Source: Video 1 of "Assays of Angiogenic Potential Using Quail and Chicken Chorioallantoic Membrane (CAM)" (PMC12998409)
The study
A methods paper on growing quail and chicken embryos in their own shells (in ovo), placing test materials on the chorioallantoic membrane, and studying blood vessel growth by histology, immunostaining and scanning electron microscopy. Eggs are incubated at 37.5°C and opened on day 3: some albumen is removed, the top of the shell is cut away and the opening is covered with clear plastic wrap. Test materials are added on day 7.

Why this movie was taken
It shows a chicken embryo at day 3, the day of egg opening and before the scheduled treatment day; a companion video shows day 10. It is an ordinary colour view from above into one opened egg, through the plastic wrap, with no stain or fluorescent marker. Bright streaks on the wrap appear to be reflections. The framing differs between the first and last frames, so the camera may have moved. Frame interval, playback speed and scale are not given; no clock or scale bar is visible in the frames supplied.

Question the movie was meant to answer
What does a chicken embryo look like in the opened egg at this stage, and what, if anything, moves or changes during filming?

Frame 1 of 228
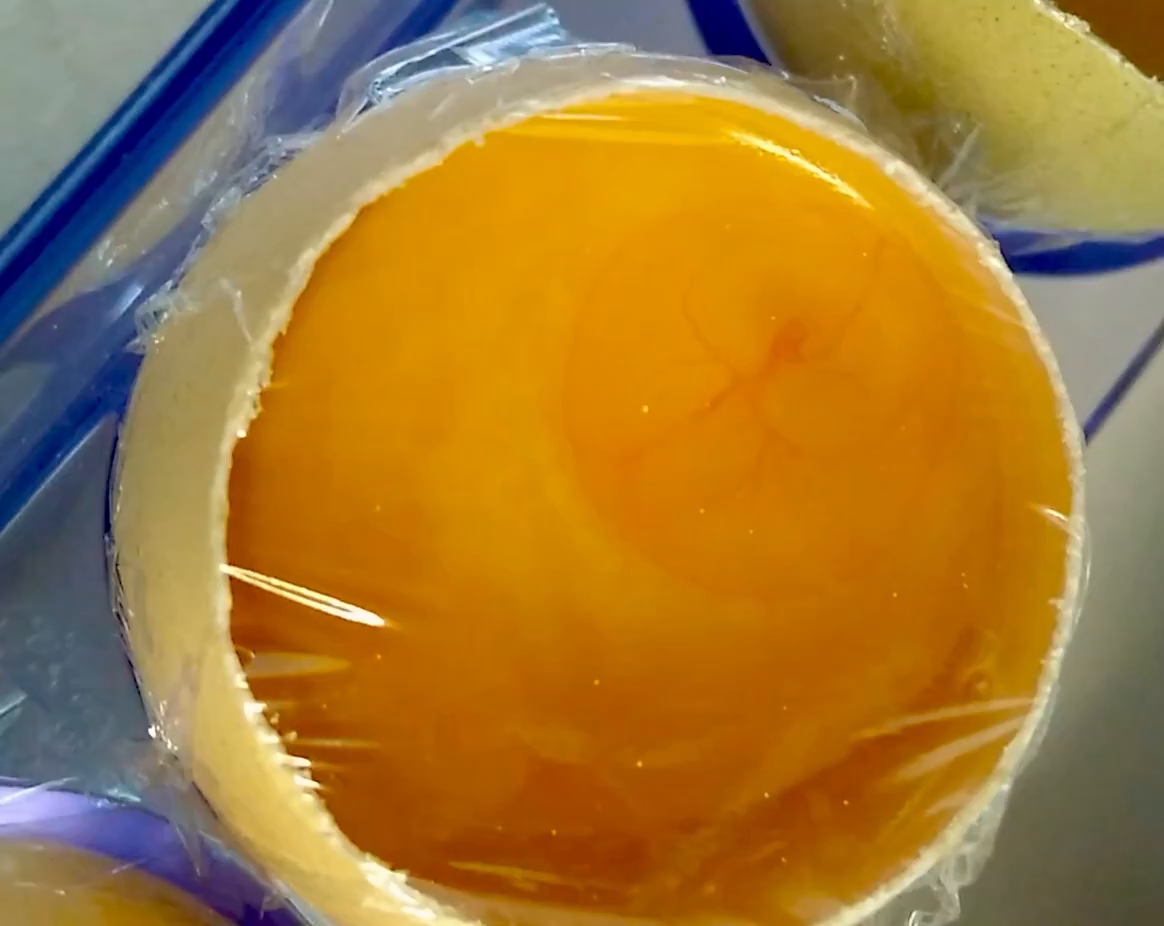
The embryo is living on its yolk and already running a blood circuit across the yolk surface, well before it has a chorioallantoic membrane to test. Haemoglobin in its red cells supplies the natural contrast: a small, denser red focus marks the embryo and probably its heart, and fine vessels branch from it across a rounded disc, the area vasculosa of the yolk sac. The thin dark arc bounding that disc is probably the sinus terminalis, the marginal vessel that collects blood and returns it through the vitelline veins.

In chick embryos of this age, the looped tubular heart pumps blood through vitelline arteries into this network, where yolk-sac endoderm passes on digested yolk nutrients and the capillaries take up oxygen. The allantois is only beginning to bud at about this time; it later fuses with the chorion to form the CAM, the target for test materials on day 7. The film therefore records the untreated starting condition after opening.

The vessels look continuous and blood-filled, with no obvious haemorrhage, and much of the visible yolk still lies outside the vascular disc. That fits an early, intact circulation, but one still frame cannot show whether the heart is beating or blood is flowing.

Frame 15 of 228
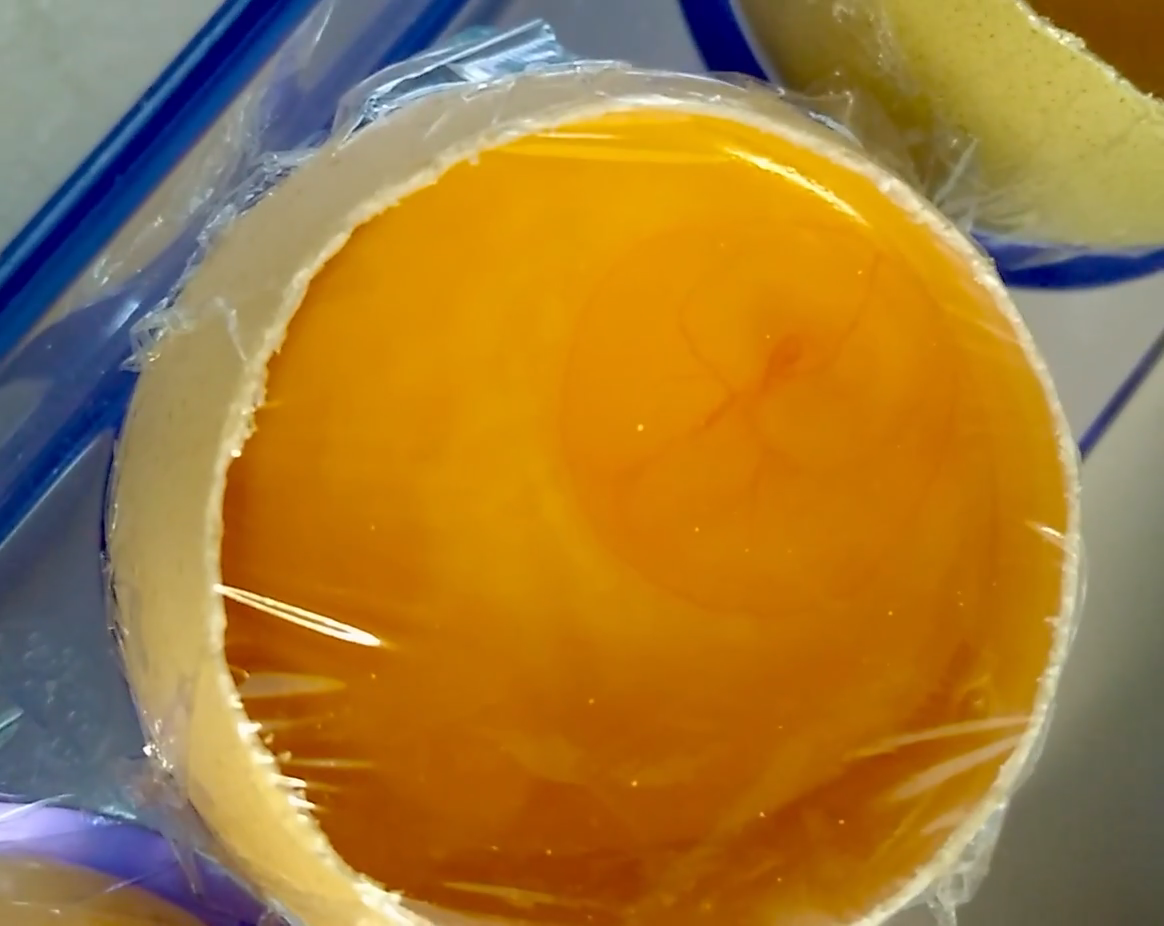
The embryo's heart is beating. The blood-dense focus at the head of the main vitelline trunk is probably the looped heart tube, and its contents shift back and forth within these 15 frames. A segment bulging on the side away from the trunk empties by about frame 4, is dense with blood near frame 10, and has emptied again by 14 to 15, leaving a slim oval in line with the trunk. A second segment, farther along the loop, darkens as the bulge pales. Loss of focus would soften both together, so blood is probably passing from one part of the tube to the next as the wall squeezes and relaxes.

The main vitelline branches and the probable sinus terminalis keep their layout, and no vessel visibly sprouts, retracts or leaks. Embryo, vascular disc and shell rim all shift together, which is camera drift rather than the embryo moving over its yolk. Blood flow in the vessels is not resolved, and vessel growth normally takes hours, so a stable pattern here says nothing about whether angiogenesis is under way.

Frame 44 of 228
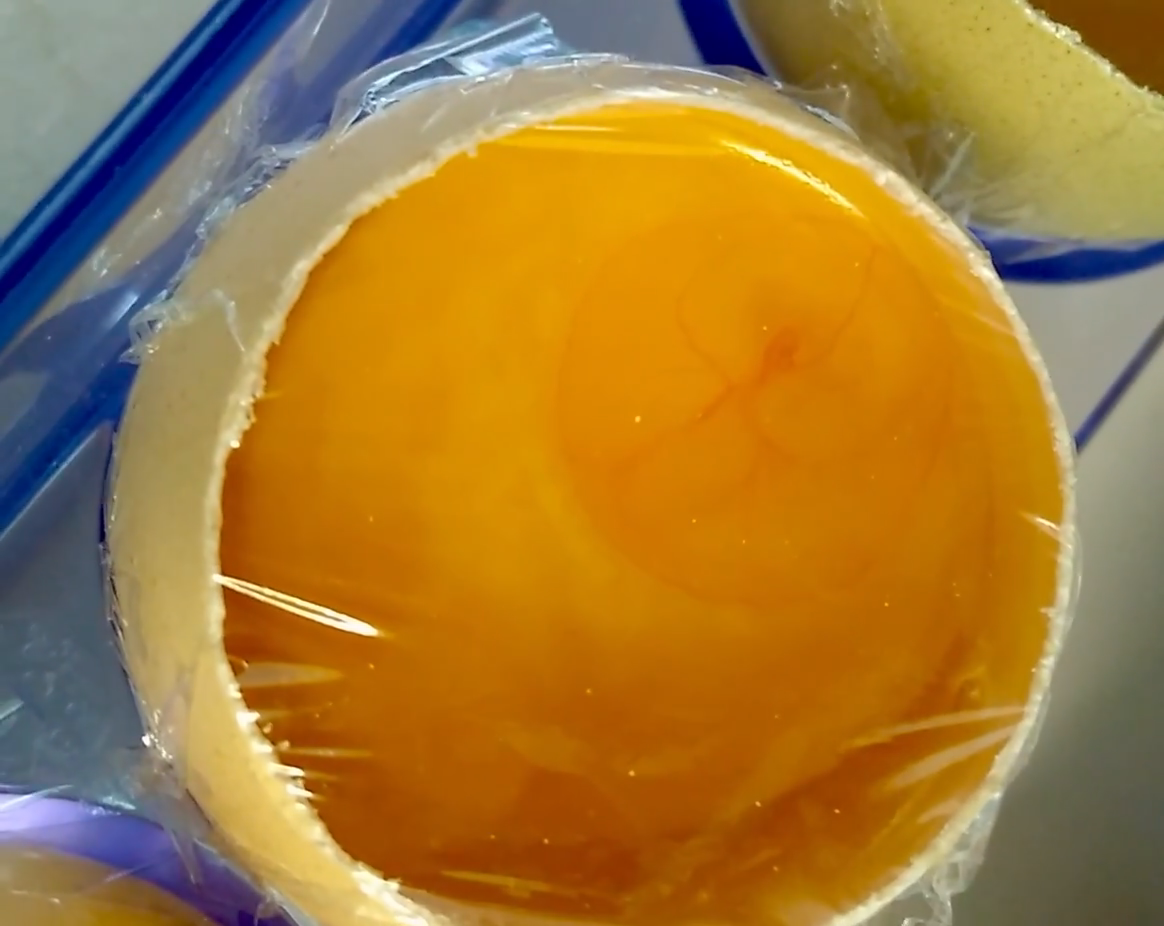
The heart keeps a steady beat. Its bulging segment fills with blood near frames 20, 31 and 42 and has emptied by about 25 and 36, so each cycle takes 10 to 11 frames. At frame 44 it is partway through emptying again, which gives the open hook. Each filling and emptying passes smoothly through the frames in between, so these are successive stages of single beats rather than chance samples of a much faster rhythm. A looped tube would do this as its muscle wall squeezes blood on and then relaxes to refill. I cannot name the chamber, and without a frame interval the cycle cannot become beats per minute.

The yolk-sac circuit itself is unchanged: the probable sinus terminalis stays intact, and no leak or new branch appears. Vitelline vessels that stay filled while the heart changes shape would fit a closed, working circulation, although moving blood is still not resolved.

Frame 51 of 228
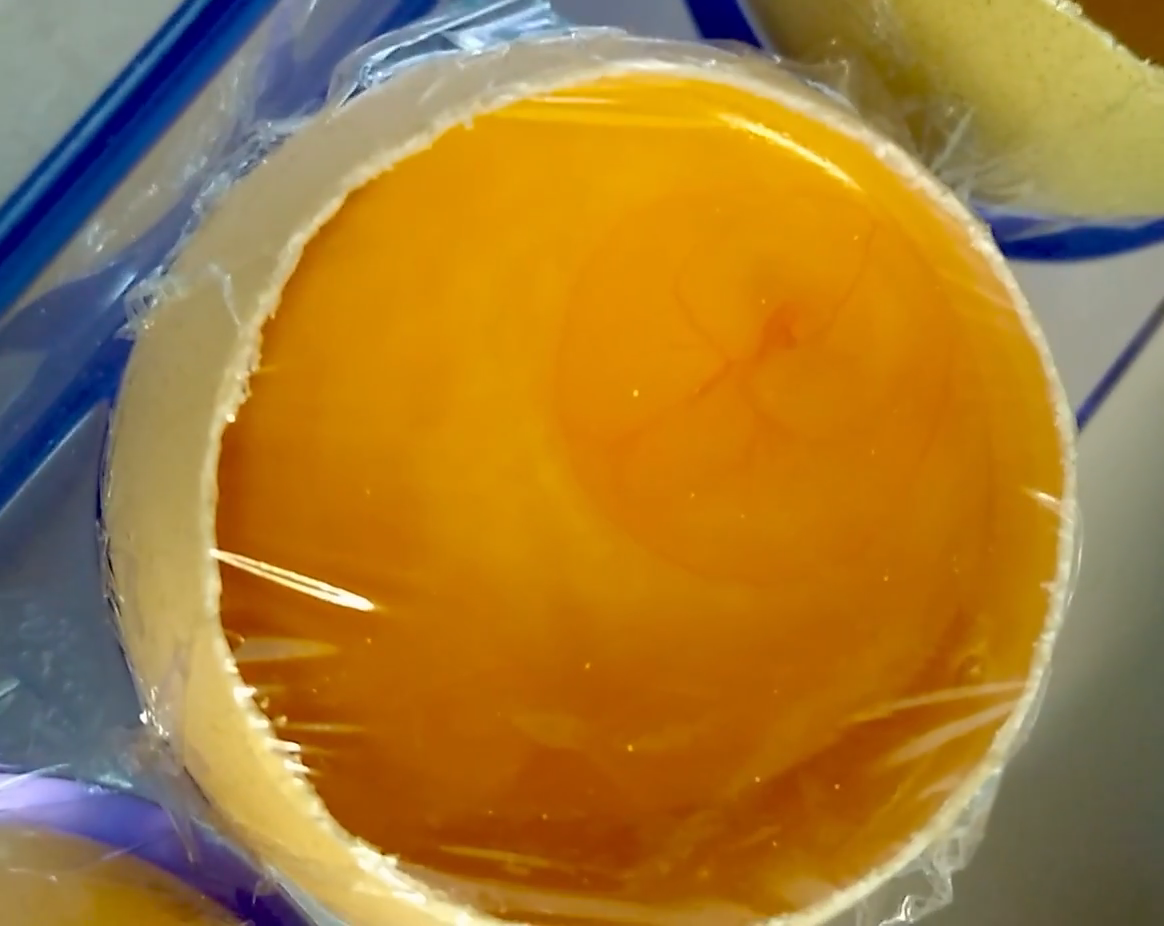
The heart shifts blood from one part of its loop to another and back. The open hook of frame 44 goes on emptying to a narrow oval by 46, when blood is densest in the segment farther along the loop. From about 48 the bulging segment refills, and by 51 the densest blood sits there, on the side away from the main vitelline branches, giving a compact, roughly triangular outline. This alternation supports a heartbeat better than a simple change in size would, and it keeps to the 10 to 11 frame cycle already seen. In chick hearts of this age, contraction travels from the inflow end through the atrium and ventricle to the outflow tract, so different segments are full at different moments. I can't tell which chamber either segment represents.

The vitelline branches and the probable sinus terminalis keep their pattern while the whole egg shifts with the camera. The embryo shows no visible body movement or bleeding, and flow in the vessels remains unresolved.

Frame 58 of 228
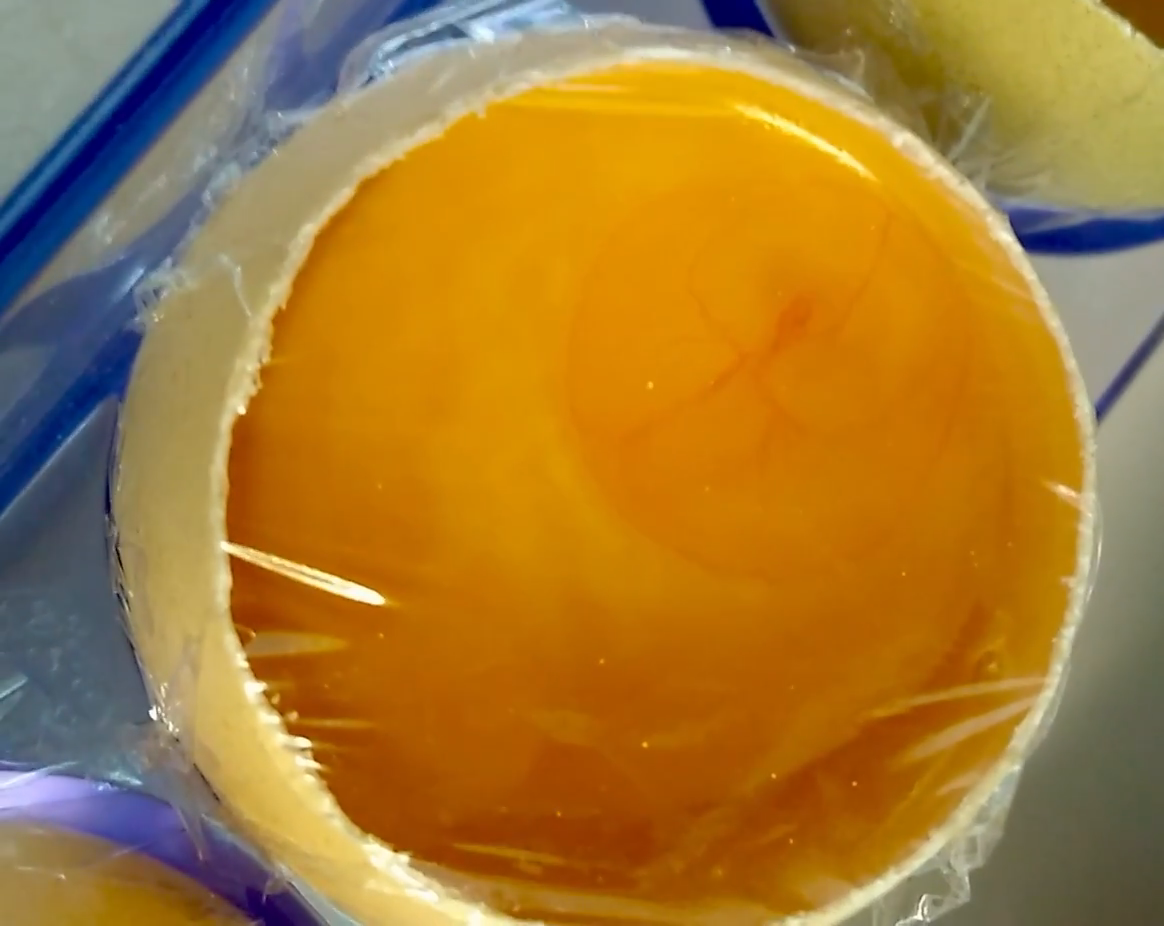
The probable heart moves out of the phase seen at frame 51. The blood-dense spot on its far side stays briefly, then fades, and by frame 55 the blood forms a narrower oval in line with the main vitelline trunk. It keeps roughly that form to frame 58. A fuller oval was also seen at frame 15, so the heart appears to be returning to an earlier shape, as a repeating beat would. The side spot was probably one bulging segment of the loop, which emptied as its wall contracted or dropped out of view as the loop twisted; the frames cannot separate these, or identify the chamber.

The vitelline trunk looks slightly crisper at the end, but its branches do not clearly widen or refill, so I would not call this a pulse reaching the yolk sac; focus could explain it. The vascular disc otherwise keeps its layout, with no visible leak and no embryo movement separable from camera drift.

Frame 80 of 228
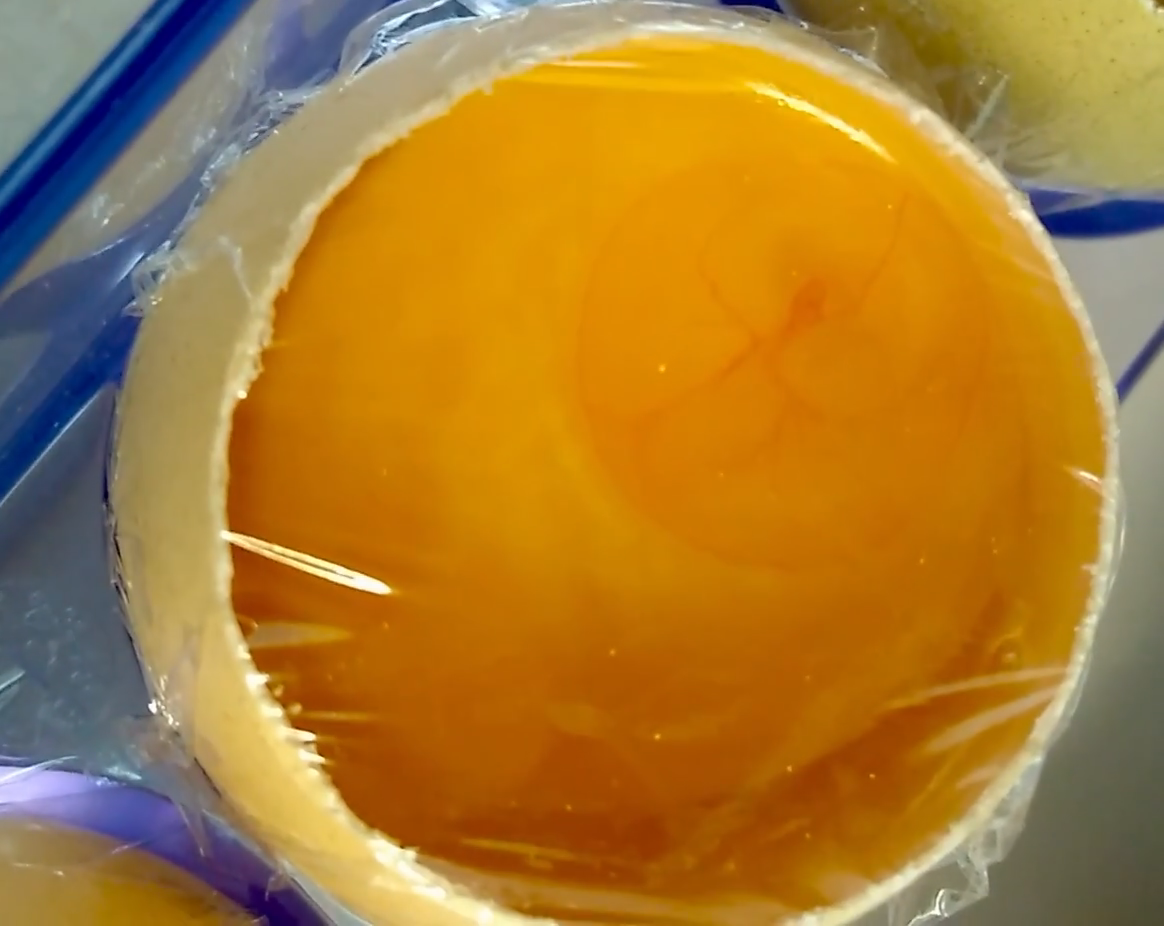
The heart goes on beating with the same sequence of shapes at a fixed spot. The oval in line with the vitelline trunk (frame 58) gives way to a compact triangle, with blood bulging to its far side, at about 62 to 63. It is an oval again by 67 to 69, bulges once more at 73, is emptied by about 77 and is just starting to refill at 80. The bulges therefore come 10 to 11 frames apart, counting the one at 52. Random focus changes would hardly alternate so regularly while the adjoining trunk keeps its form.

Probably one segment of the looped tube fills as another empties, driven by the heart's own pacemaker cells near the inflow end. The chambers remain unresolved, and without a frame interval the cycle cannot become beats per minute.

The vitelline vessels show no clear matching pulse, growth or leakage.

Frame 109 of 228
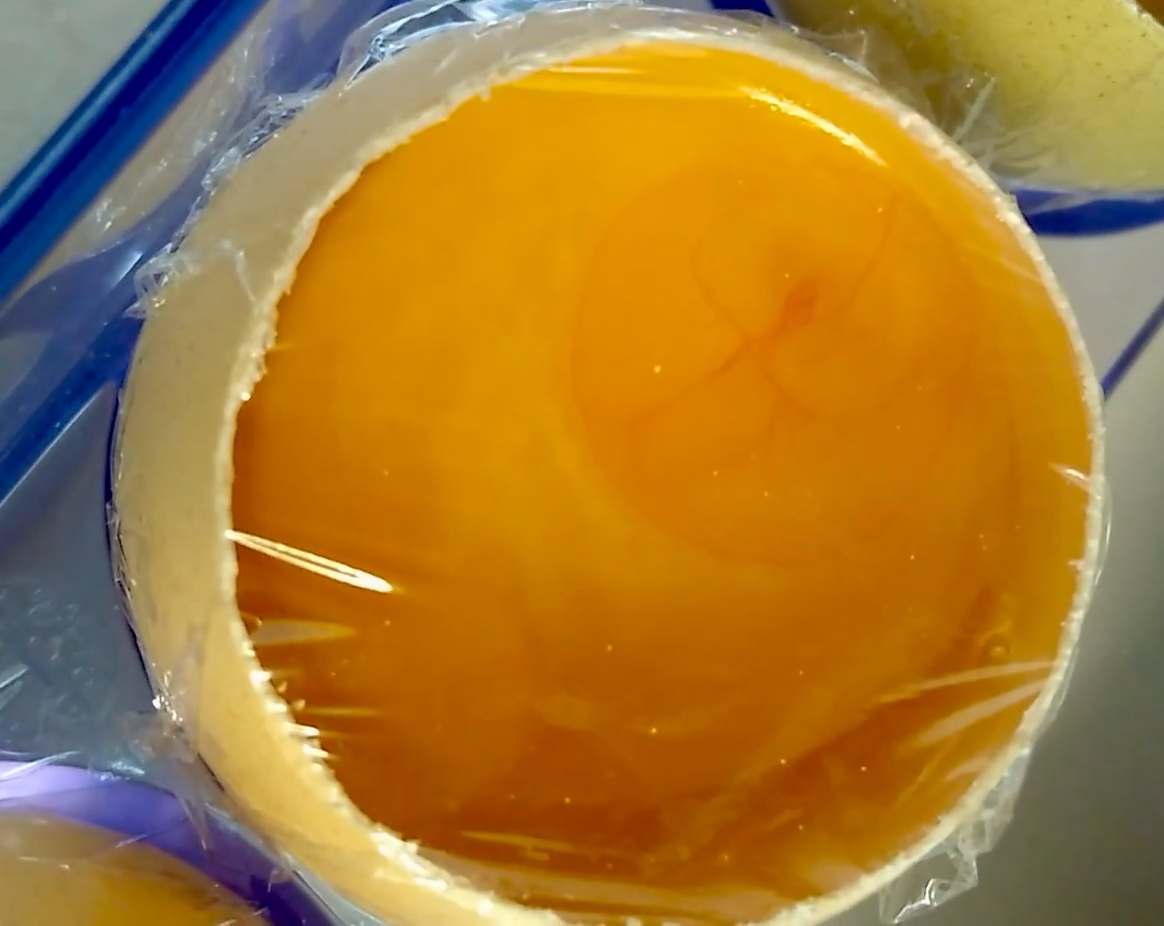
The heart keeps up its rhythm without a missed beat. Blood fills the bulging segment near frames 84, 95 and 105, giving a compact triangle with a far-side bulge. The segment has emptied by about 88 and 99, leaving an oval along the vitelline trunk, and is nearly empty again as a narrow oval at 109. The spacing stays at 10 to 11 frames.

No pause, slowing or lasting change of shape is evident, which suggests the pacemaker cells are still driving the heart in the opened egg. Chick hearts at this stage slow sharply when cooled: in one study, embryos of 72 to 75 hours fell from about 100 to about 10 beats per minute at room temperature (PMC10586597). The even spacing here argues against strong cooling during this interval.

The vitelline branches and probable sinus terminalis keep their layout without visible leakage, pulsation or growth, and the embryo moves only with the shell, as camera drift would produce.

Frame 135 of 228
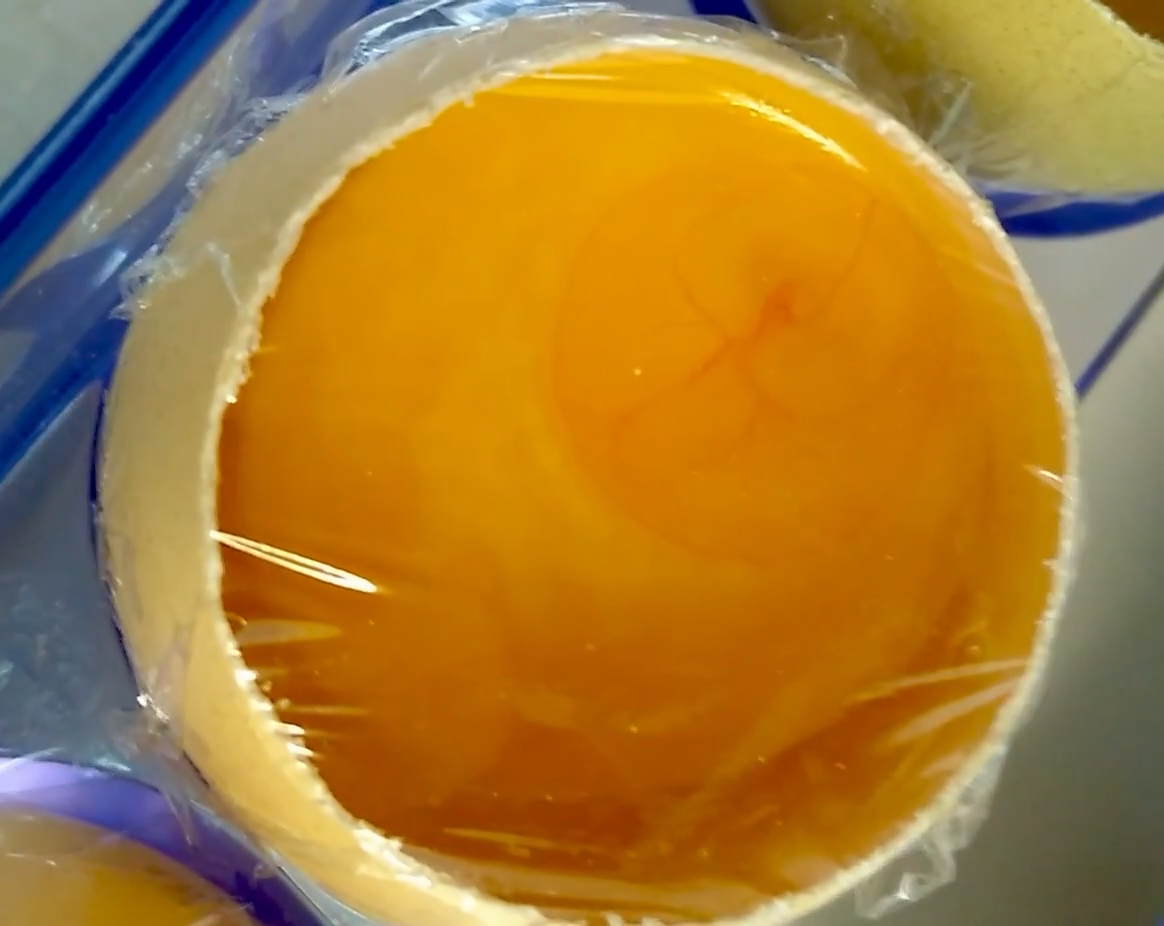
The heart goes on beating in place at an even pace. From a narrow oval at frame 109, its bulging segment fills by about 116 and still looks compact at 118, then empties by 121. It fills again near 126, is an elongated oval at 131, and by 135 shows a small hook with a dense spot on its far side as the segment refills. The two fillings near 116 and 126 are 10 to 11 frames apart, so the rhythm has not changed.

The shape at 135 is a stage on the way to the next full bulge: blood is leaving one segment of the loop and collecting in another. The vitelline branches look slightly different in sharpness but keep their connections, without clear widening, leakage or growth. Focus or compression explains that better than a pressure pulse.

